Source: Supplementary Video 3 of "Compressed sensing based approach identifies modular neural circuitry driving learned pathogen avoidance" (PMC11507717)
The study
The authors place adult C. elegans on lawns of the pathogenic bacterium Pseudomonas aeruginosa PA14, film them for up to 18 hours, and ask how pathogen exposure affects behaviour around the lawn and which neurons are involved.

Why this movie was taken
It is one of three recordings of the lawn assay at different times (2, 8 and 14 hours into the assay); this one is probably the 14-hour recording. In this assay 10 one-day-old adult hermaphrodites, raised on E. coli OP50, are put on a lawn grown from a 5 µl drop on NGM agar, with a ring of filter paper around it to keep worms from reaching the plate edge. Strain is not stated for this movie. Single greyscale view, no fluorescent marker. The printed clock runs from 0.0 to 30.0 min over 301 frames, about 6 s apart. No scale bar.

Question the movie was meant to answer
Where are the worms relative to the lawn at this stage of exposure, and how do they behave when they meet its edge?

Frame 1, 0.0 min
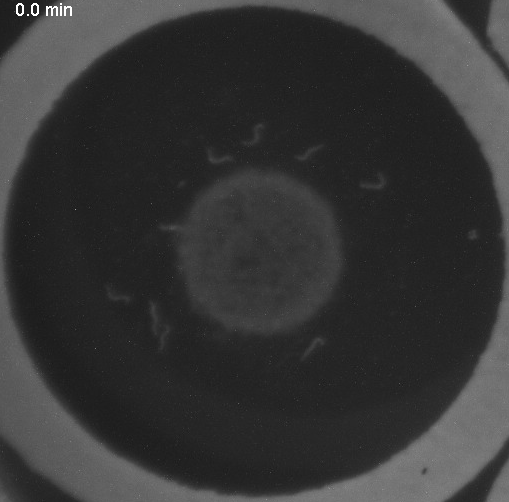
Ten adult hermaphrodites share an agar arena with one food source, a lawn of PA14, and each must keep choosing whether to feed there or stay away. *C. elegans* eats bacteria by pharyngeal pumping and normally settles on food, turning back when its head crosses the lawn edge. PA14 is edible but colonises the gut and releases toxins and metabolites. In other work, worms are first drawn to such lawns, then leave over hours as infection, intestinal bloating and chemosensory cues, including learned odour aversion, turn attraction into avoidance (PMC6884406). The filter-paper ring confines the animals, so the recording can probe both where they stay and what they do on touching the lawn again.

The population is already in an avoidance state: nine worms can be counted, all with most or all of the body on bare agar. No worm shape shows inside the lawn, and since crawling worms are visible through the bacteria in recordings of this plate at 2 and 8 hours, a tenth worm hidden there is unlikely. Most remain within a few body lengths of the lawn rather than dispersing to the paper, so they probably still sense it or keep returning. Their bent, sinuous postures suit crawling animals, but a still cannot show movement. One worm lies end-on to the lawn, touching its margin; whether it is entering, sampling or leaving is not yet clear.

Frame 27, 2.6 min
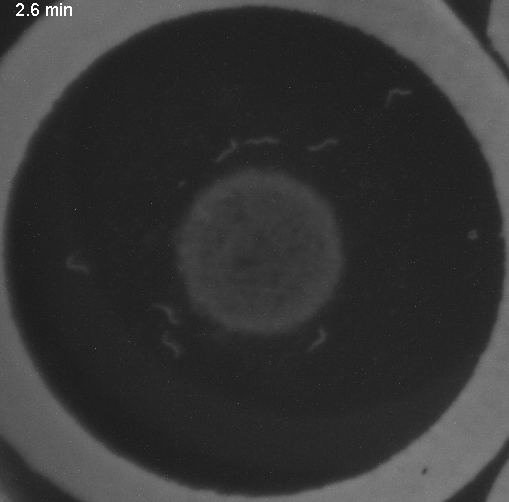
The avoidance is not absolute: the worm that was touching the lawn goes in. It is still at the margin at 0.5 min, is off the bare agar by 0.9 min, and eight worms are left outside. Its body stays traceable as a faint streak in the rim of the lawn, reaching no more than about three-quarters of a body length in, and from about 1.0 min it barely moves. It therefore visits the edge of the food without exploring the interior; whether it feeds there cannot be seen.

The other worms divide into two behaviours. Two move outward: the one up and right of the lawn bends into a tight hook at about 1.3 min, then runs toward the paper, as in a reorientation followed by a forward run, while the worm on the left turns and creeps away. The remaining six keep changing posture but hardly travel, so they are alive and moving without net progress. Even the fastest covers only about three body lengths net, well below typical roaming on bare agar. Local searching with frequent reversals, a dwelling-like state near food odour, or infection-related lethargy could each explain this.

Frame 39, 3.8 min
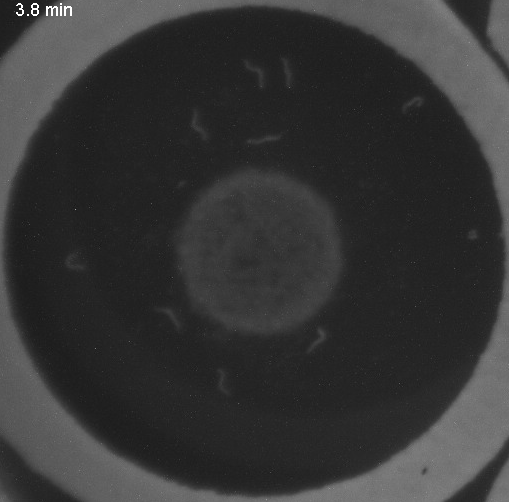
The lawn visit was brief: the worm comes out through the upper-left margin and restores the count outside to nine. Its faint streak stays visible until its tip breaks the margin at 2.7 min, so it is the animal that went in. It is strongly bent at the edge at 3.0 min, fully on bare agar by about 3.2 min, then moves about a body length farther out. Its body was wholly inside for just under two minutes, which fits sampling followed by rejection rather than settled feeding. Chemical repulsion, gut distress or learned aversion could each drive this.

Three worms that had barely travelled now run, so their earlier stillness was not fixed lethargy. Two above the lawn run outward by over two body lengths, one after touching a neighbour that stays put. A third, at lower left, coils tightly at 2.8 min and then runs almost two body lengths around the lawn, ending scarcely farther from it, as after an omega turn. The worm nearest the paper also coils at 3.0 min and stalls without touching it. In other work, SMD and RIV head motor neurons help shape such deep bends.

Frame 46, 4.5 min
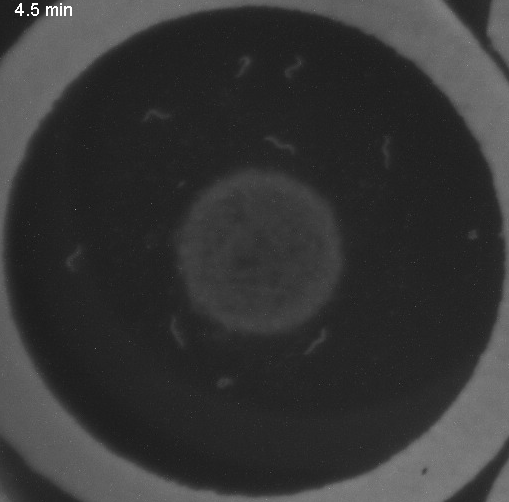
The worms remain in avoidance but keep resetting their direction, so outward runs need not become sustained escape. The worm nearest the paper, stalled in a bend before, straightens and travels inward by over a body length by 4.2 min, then stops well short of the lawn. This fits reorientation followed by a short run; whether lawn odour guided it is unknown. The two that had run outward above the lawn also lose their heading: one closes into a tight, omega-like bend at 4.2 min, and the other backs or turns inward from its outermost point and hooks by 4.5 min.

The animal that probably left the lawn continues away by about another body length, consistent with rejection outlasting contact. The others flex or shift only slightly, and one below the lawn coils compactly at 4.5 min. All nine visible worms stay outside and none touches the margin, so this interval shows local search rather than edge testing.

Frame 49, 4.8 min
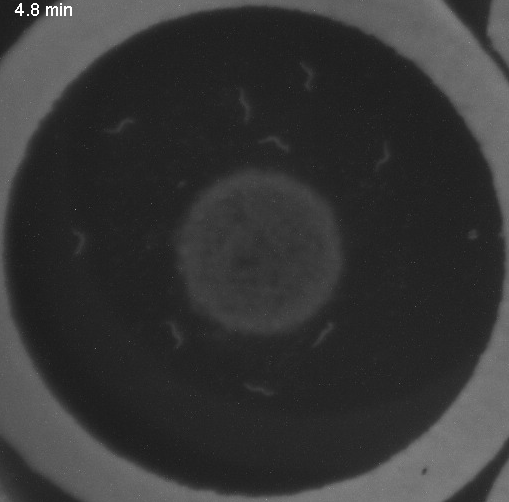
Tight bends now resolve into runs, supporting the earlier reading of them as reorientations rather than signs of collapse. The worm coiled below the lawn opens out by 4.6 min and crawls about a body length, roughly parallel to the margin. Of the two outermost worms above the lawn, the one that had hooked straightens and travels inward by just over a body length, while its neighbour folds compactly at 4.6 min and reopens at a new angle by 4.8 min, consistent with an omega turn.

The probable lawn-leaver keeps moving outward by another body length, so whatever drives it away persists without contact. The inward run shows that others do not hold the same heading; a weak or intermittent lawn cue, or undirected search, could explain both. Even these runs are slow for bare agar, at about a body length in 18 seconds. The worm on the left creeps half a body length, and the rest barely shift. All nine visible worms remain outside, none touching the lawn edge.

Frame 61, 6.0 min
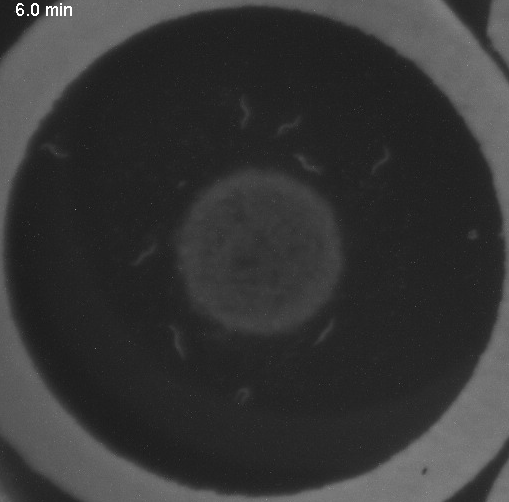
The worms still search without committing to the lawn or to escape. The worm on the left curls at 5.0 min, then runs nearly two body lengths inward by 5.6 min and stalls under a body length from the margin. Stopping short suggests it can reject the lawn before contact, perhaps by odour, though a chance pause fits too.

Below the lawn, one worm crawls about half a body length, retraces its path from 5.4 min and coils by 6.0 min. This looks like a reversal followed by an omega turn, although head and tail are not resolved. In other work, AVA command interneurons drive such reversals.

The probable lawn-leaver bends tightly at 5.6 min but resumes outward, nearly reaching the paper. Above the lawn, a worm running inward meets a neighbour at 5.2 min and stalls; the neighbour, already moving, continues along the margin. Four others barely travel, and all nine visible worms remain outside.

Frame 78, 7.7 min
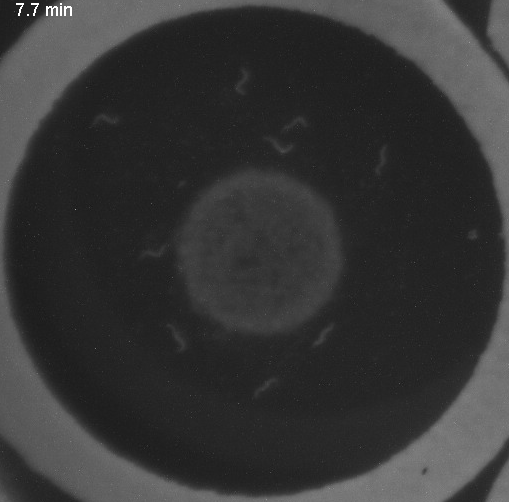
The filter paper, rather than a change of motive, probably ends the longest outward run. The probable lawn-leaver brings its tip to the paper at about 6.1–6.3 min, backs off by 6.5 min, turns and travels inward over two body lengths by 7.4 min. It bends sharply there and slips back slightly by 7.7 min, still about three body lengths from the lawn. In other work, nose touch and noxious cues drive reversals through ASH and other sensory neurons. Withdrawal straight after contact fits such a reflex, though head and tail are not resolved and paper dryness or chemistry could also act.

Above the lawn, one worm moves outward about a body length. Another, which started near the margin, moves about as far but mostly around the lawn, meeting its neighbour at 7.1 min; the neighbour draws back and both stall. The coiled worm below the lawn opens by 6.3 min and crawls about a body length, supporting reorientation. The left worm bends at 7.1 min and edges toward the margin without touching it. Three others barely shift. All nine visible worms remain outside, so avoidance holds.

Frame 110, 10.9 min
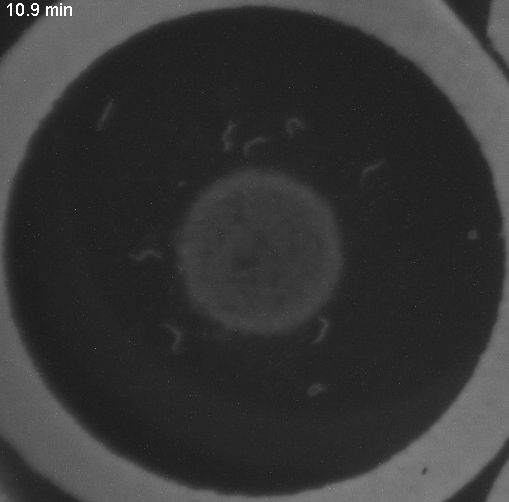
The worms still hold off the lawn without escaping it, and reorientation can turn them back toward it. Above the lawn, the outermost worm folds tightly at 9.3 min, then runs nearly two body lengths inward by 10.4 min and stalls about half a body length short of the margin. The rightmost worm bends into a C at 9.3 min, moves most of a body length inward by 9.8 min and also stalls, farther out. Random turning or a mix of attraction to food odour and learned repulsion could produce this.

The two neighbours above the lawn overlap at 8.8 min and separate by 9.1 min, so their contact is transient rather than stable clumping; which worm is which is then uncertain.

Below the lawn, one worm creeps, backs up and bends by 9.8 min, runs about two body lengths by 10.4 min, then coils. The probable lawn-leaver only flexes in place. The left worm lingers close to the margin, and the lower-right worm swings round to point a tip at it, within about a tenth of a body length, but no entry is visible among the nine.

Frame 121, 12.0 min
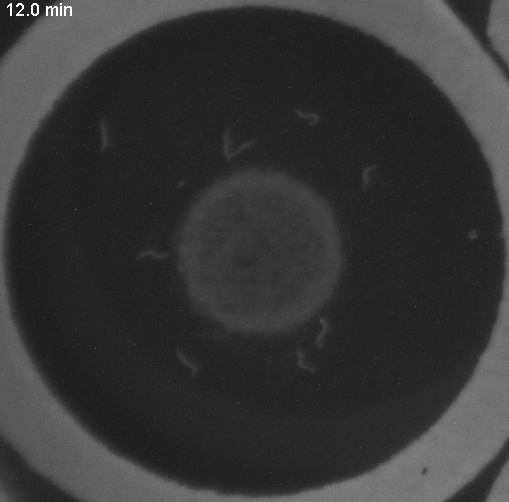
The worms keep turning without committing to the lawn, and reversal appears to follow runs even well away from any barrier. Below the lawn, the coiled worm opens and crawls about a body length by 11.1 min. It then backs up or turns around, travels inward over a body length by 11.6 min and stalls just short of the margin, still there at 12.0 min. Like the left worm's earlier stop, this could reflect odour or metabolites sensed before contact, though a chance pause fits too.

The probable lawn-leaver hooks repeatedly, coils at 11.8 min and reopens, for half a body length net, so its urge to leave has given way to local reorientation. The coiled worm above the lawn also opens, shifts slightly and recoils. The left worm advances and withdraws by a fraction of its length near the margin, as in tentative probing. The lower-left worm creeps roughly parallel to the edge, and two neighbours above the lawn meet end to end. All nine visible worms remain outside.

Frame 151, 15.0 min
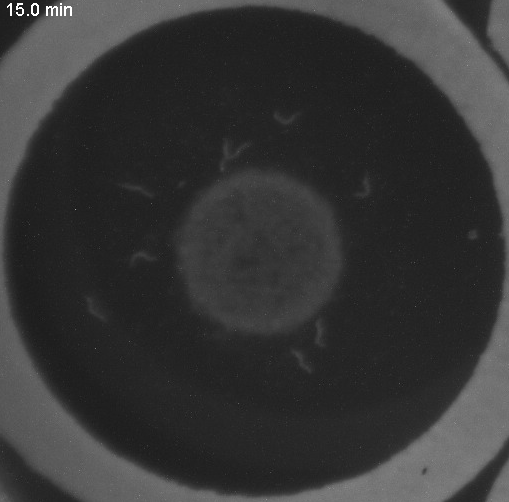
The avoiding worms keep moving toward and away from the lawn independently, so avoidance here is not a uniform outward drive. The probable lawn-leaver returns about two body lengths toward the lawn in short steps, bending sharply at 13.0 and 14.5 min, and ends just over a body length from the margin. The lower-left worm instead runs about three body lengths around and away from the lawn by 13.5 min. It then stays coiled for about half a minute, from 13.8 to 14.3 min, opens at 14.4 min, recoils briefly at 14.5 min and is open again by 14.6 min. In other work an omega turn takes seconds, so the first coil is a slowed or held turn, perhaps from infection, while the second could be an ordinary one.

The left worm withdraws by a third of a body length, which supports tentative probing. The others mostly flex or shift locally; one of the touching pair ends with its tip just short of the margin. In other work, local search after food loss gives way to wider search at about 15 min (PMC4358340), so turning this late in exposure probably reflects continuing lawn cues or sickness. All nine visible worms stay outside.

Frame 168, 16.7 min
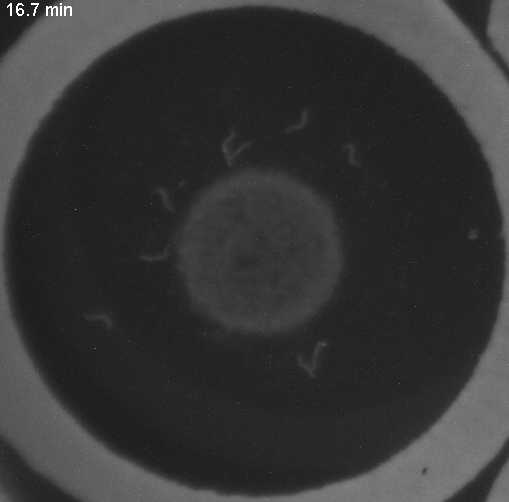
The avoiding worms keep drifting in toward the lawn and then holding off, as though attraction and aversion balance near its edge. The probable lawn-leaver advances about a body length in small steps, then bends toward the lawn by 16.7 min, ending about a third of a body length short. The left worm also edges inward, its tip just shy of the margin, resuming its tentative probing. The worm at lower right, whose tip had rested at the edge, instead pulls back over half a body length after 16.1 min and meets its neighbour. Odour or metabolites could cause this withdrawal before entry, but so could a spontaneous reversal.

The lower-left worm runs over a body length, bends sharply at 15.6 min and comes back by 16.1 min, so it can still crawl despite its earlier coiling. The pair above the lawn stays in contact. It is not the pair that overlapped and parted near 9 min, so contacts here vary from seconds to minutes, which does not by itself establish social clumping. All nine visible worms stay outside.

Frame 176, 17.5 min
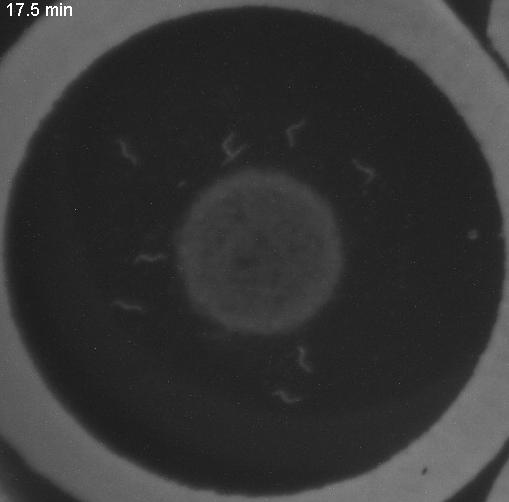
The lawn now sets off a clear avoidance response. The probable lawn-leaver completes its approach, its tip at or just short of the margin at 17.0 min, then hooks sharply by 17.1 min and runs outward over two body lengths by 17.5 min. Approach, turn and rapid escape in sequence suggest active rejection more than a chance pause, although contact is not resolved. The run, about a body length per 10 s, also shows that the worm's muscles and motor circuit still work well, so its earlier slow steps were not simply weakness. In other work, ASJ neurons respond to PA14 phenazines and nitric oxide (PMC6884406, PMC6066330), but the phenazine response alone did not cause lawn avoidance, whereas gut bloating did. Worms already exposed to *P. aeruginosa* reversed from it through AWB and command interneurons (PMC9548130). Which of these acts here is not shown.

At lower right, the withdrawing worm slides past its neighbour, bends by 17.2 min and ends about one and a half body lengths from the lawn, while the neighbour hardly travels. The lower-left worm bends and moves inward about a body length, so departures are individual. The left worm hesitates near the edge, and the pair above stays in contact. All nine visible worms remain outside.

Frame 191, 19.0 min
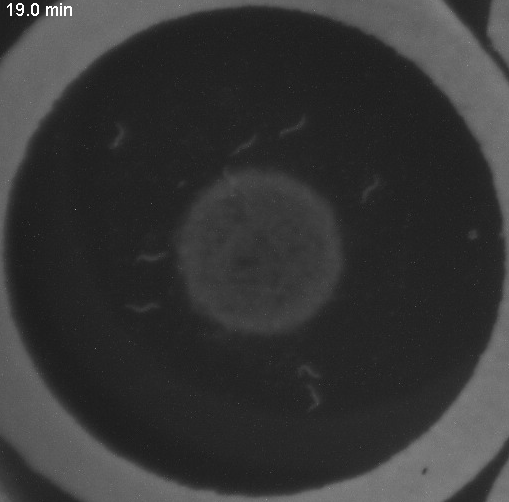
Avoidance gives way in one animal while the others hold off, so each worm seems to set its own balance between food attraction and pathogen aversion. Of the touching pair above the lawn, the worm nearer the margin inches inward for about a minute and reaches the edge by 18.5–18.8 min. It then slips mostly inside by 19.0 min, only one end still at the margin, while its neighbour stays on bare agar. The edge did not trigger a visible reversal this time. Hunger could outweigh repulsion, since in other work food deprivation lowers worms' sensitivity to repellents (PMC9070953); brief sampling fits equally well, and feeding cannot be seen.

The probable lawn-leaver ends its rapid escape with two deep bends, coiled at 18.2–18.3 min, open at 18.4 min, coiled again at 18.5 min and open at 18.6 min. By 19.0 min it is about half a body length farther out. Each coil opens within about 12 s, so these fit brief omega-like turns and give no sign of slowed bending in this worm. At lower right, the withdrawn worm turns back beside its neighbour, and the left worm still waits near the edge.

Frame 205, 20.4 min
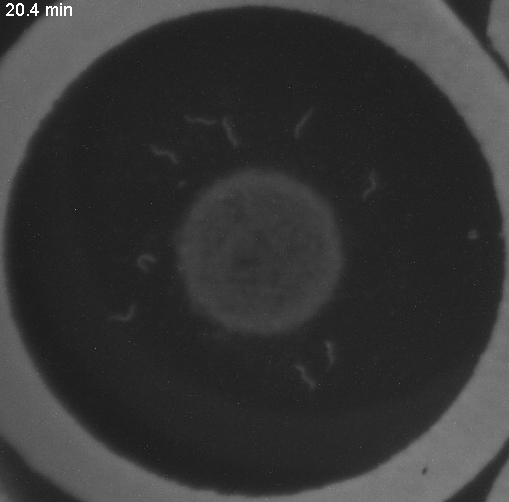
The second lawn visit ends in rejection, favouring brief sampling over a hunger-driven commitment to feed. The visitor is wholly inside by 19.1 min, but its body stays visible as a streak in the rim, and it re-emerges, hooked, at the same margin by 19.5 min. It lingers there, mostly out by 19.9 min and bent by 20.2 min, then runs about a body length outward by 20.4 min. It was in contact with the lawn for about a minute and a half but entirely inside for only about 25 s, a shorter immersion than the first visitor's nearly two minutes. This hesitant exit followed by a quick run suggests that aversion overcomes food retention at the edge, perhaps through ingested toxins, metabolites or learned odour.

Its neighbour curls at 19.5 min, then moves outward without entering. The probable lawn-leaver turns by 19.9 min and runs inward over a body length. The left worm stops just short of the margin, then curls back, and the lower-left worm withdraws slightly, both consistent with rejection before contact. The lower-right pair overlap at 19.5 min and separate, one heading lawnward. All nine visible worms are outside again.

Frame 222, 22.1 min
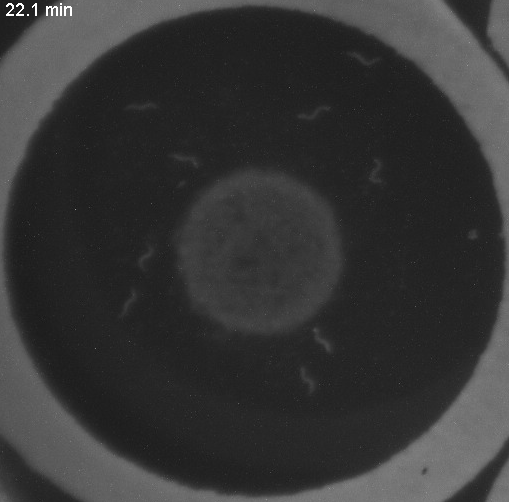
Rejection of the lawn outlasts contact again. The worm that probably made the second lawn visit first moves outward, folds into a hook by 21.0 min, then runs nearly five body lengths by 22.1 min, ending within half a body length of the paper. At about a body length per 11 s, this matches the earlier rapid escape, so crawling capacity is preserved in this animal. The path circles the lawn more than it leads straight out, which fits suppressed turning after one reorientation better than steering directly down an odour gradient. In other work, such long runs follow when reversal-promoting interneurons such as AIB are less active.

Its former neighbour also leaves, with a brief retreat, by nearly two body lengths. The left worm uncurls, brings its tip close to the margin at 21.0 min and pulls back, another probable rejection before contact. At lower right, one worm bends, advances and then waits just short of the edge. All nine visible worms remain outside.

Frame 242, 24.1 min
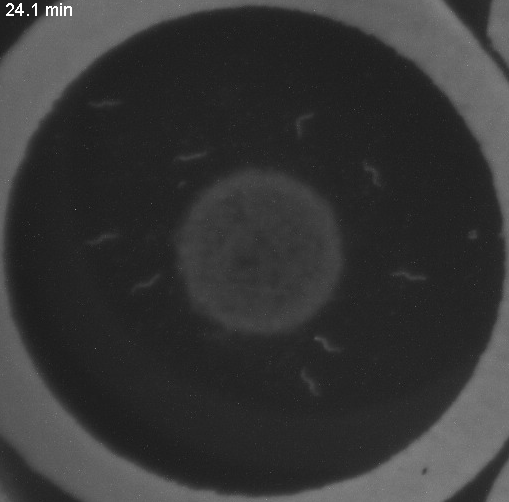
The worm that probably made the second lawn visit keeps roaming although its escape path is nearly blocked. It bends beside the paper by 22.4 min, follows the arena's curve, hooks at 23.1 min, then runs on before stalling by 23.8–24.1 min. It covers over six body lengths net, at its quickest about one per 10 s, and ends nearer the lawn, about one and a half body lengths from the margin. This supports the earlier idea that escape becomes sustained forward crawling with few turns rather than steering directly away. Paper or a weak lawn cue could have bent its path.

The left worm turns back without touching the edge and runs over a body length outward, another probable rejection before contact. The lower-left worm instead moves almost a body length inward after 23.4 min, so approach still competes with aversion. Above the lawn, the outermost worm hooks, slips back and resumes outward, while another folds by 24.1 min. The lower-right pair barely travels, one still waiting just short of the edge. All nine visible worms stay outside.

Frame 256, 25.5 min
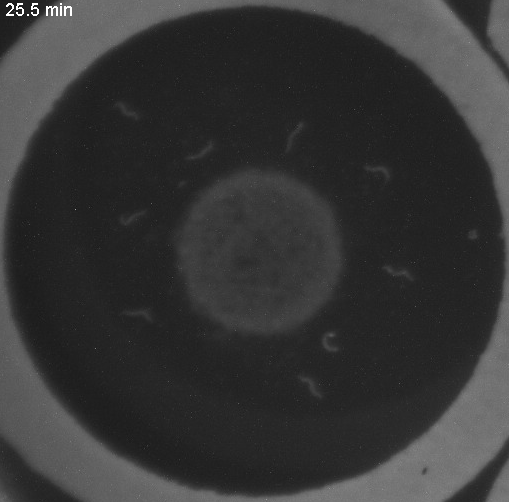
The sustained roaming has given way to local reorientation: no worm now travels more than about a body length net, although several reset their heading. Escape therefore seems to be a temporary state rather than a lasting response to the lawn.

Of the two worms left of the lawn, the upper folds at 24.6 min, reopens, closes almost into a ring at 25.3 min and is open again by 25.5 min, about a body length from where it began and nearer the lawn. The lower withdraws and turns from 24.6 min, coils at 25.3 min and also opens by 25.5 min. Opening within about 12 s fits rapid omega-like turns, so turning is not uniformly slowed, as infection might predict.

The outermost worm turns inward for over half a body length. At lower right, the worm waiting short of the edge bends by 24.8 min and curls into a C by 25.5 min, perhaps beginning another rejection before contact, though its exit direction is unseen. All nine visible worms stay outside.

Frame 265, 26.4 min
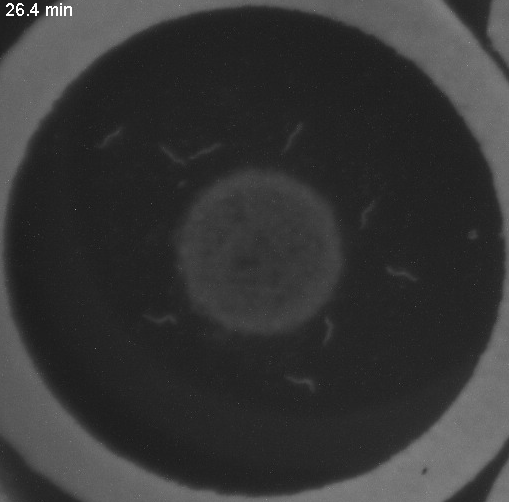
Reorientation gives way to travel again, and several worms drift lawnward, so attraction still balances aversion. The upper worm left of the lawn, which closed into a near-ring earlier, runs over two body lengths by 26.0 min, around the lawn rather than straight out. This supports reading that bend as an omega-like turn. It meets the outermost worm, which had just curled and moved inward. They overlap at 26.1 min and separate by 26.2 min, leaving their identities uncertain. One moves outward, while the other reaches a third worm about a body length from the lawn. The quick parting argues against stable clumping.

The upper-right worm reorients and travels inward over a body length, and the lower-left worm creeps almost as far inward. At lower right, the C-shaped worm opens with one end just short of the margin, which weakens my suggestion that it was beginning a rejection. Food odour or undirected search could explain these approaches. All nine visible worms stay outside.

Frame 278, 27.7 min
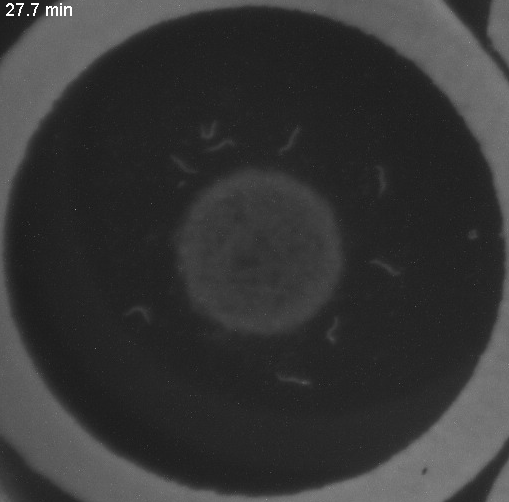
Fast crawling is not reserved for fleeing the lawn: the outermost worm, last seen heading away, now reverses course and runs back. It hooks at 26.8 min, then covers over two body lengths by 27.3 min, partly inward and partly around the lawn, at one point about a body length per 10 s. That matches the earlier escape speeds, so those runs may reflect a general roaming state that follows reorientation. It touches a neighbour at 27.5 min and folds into a U by 27.7 min; the touch may have triggered the bend, but a spontaneous turn also fits.

Approach and withdrawal still coexist. The lower-right worm bends from 26.6 min, straightens, edges lawnward by 27.5 min, then slips back slightly without touching, so it keeps testing from outside. The upper-right worm moves outward nearly a body length through repeated bends, and the lower-left worm withdraws over half of one. The touching pair separates slightly, again arguing against stable clumping. All nine visible worms stay outside.

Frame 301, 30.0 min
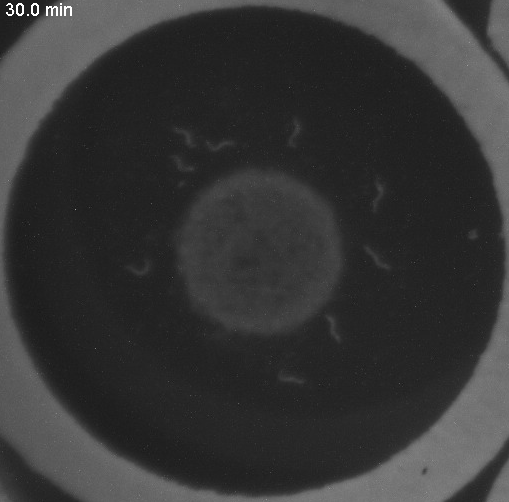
Avoidance holds to the end, and the lower-left worm makes one more lawn approach that it breaks off, this time apparently on reaching the edge. It folds into a U by 28.1 min, reopens and crawls over a body length net around and toward the lawn, its tip meeting the outer margin at 29.4–29.5 min. By 29.6 min it has drawn back about a third of a body length, and by 30.0 min it is curled farther out. Withdrawal within seconds of reaching the bacteria fits rejection at the edge, though a spontaneous reversal also fits.

The U-bent worm opens against its neighbour; three worms nearly form a chain at 28.5 min but part by 28.8 min, leaving identities uncertain. One moves outward, then slips back, again arguing against stable clumping. The lower-right worm bends repeatedly, and from about 29.0 min rests one tip at or just short of the margin without entering. The rest shift by half a body length or less.

Over 30 minutes, avoidance appears as lingering nearby, breaking off approaches before or at the edge and leaving after two brief visits. Such behaviour suggests persisting attraction checked by aversion, but cannot identify the cue or neurons. The tenth worm remains unaccounted for.

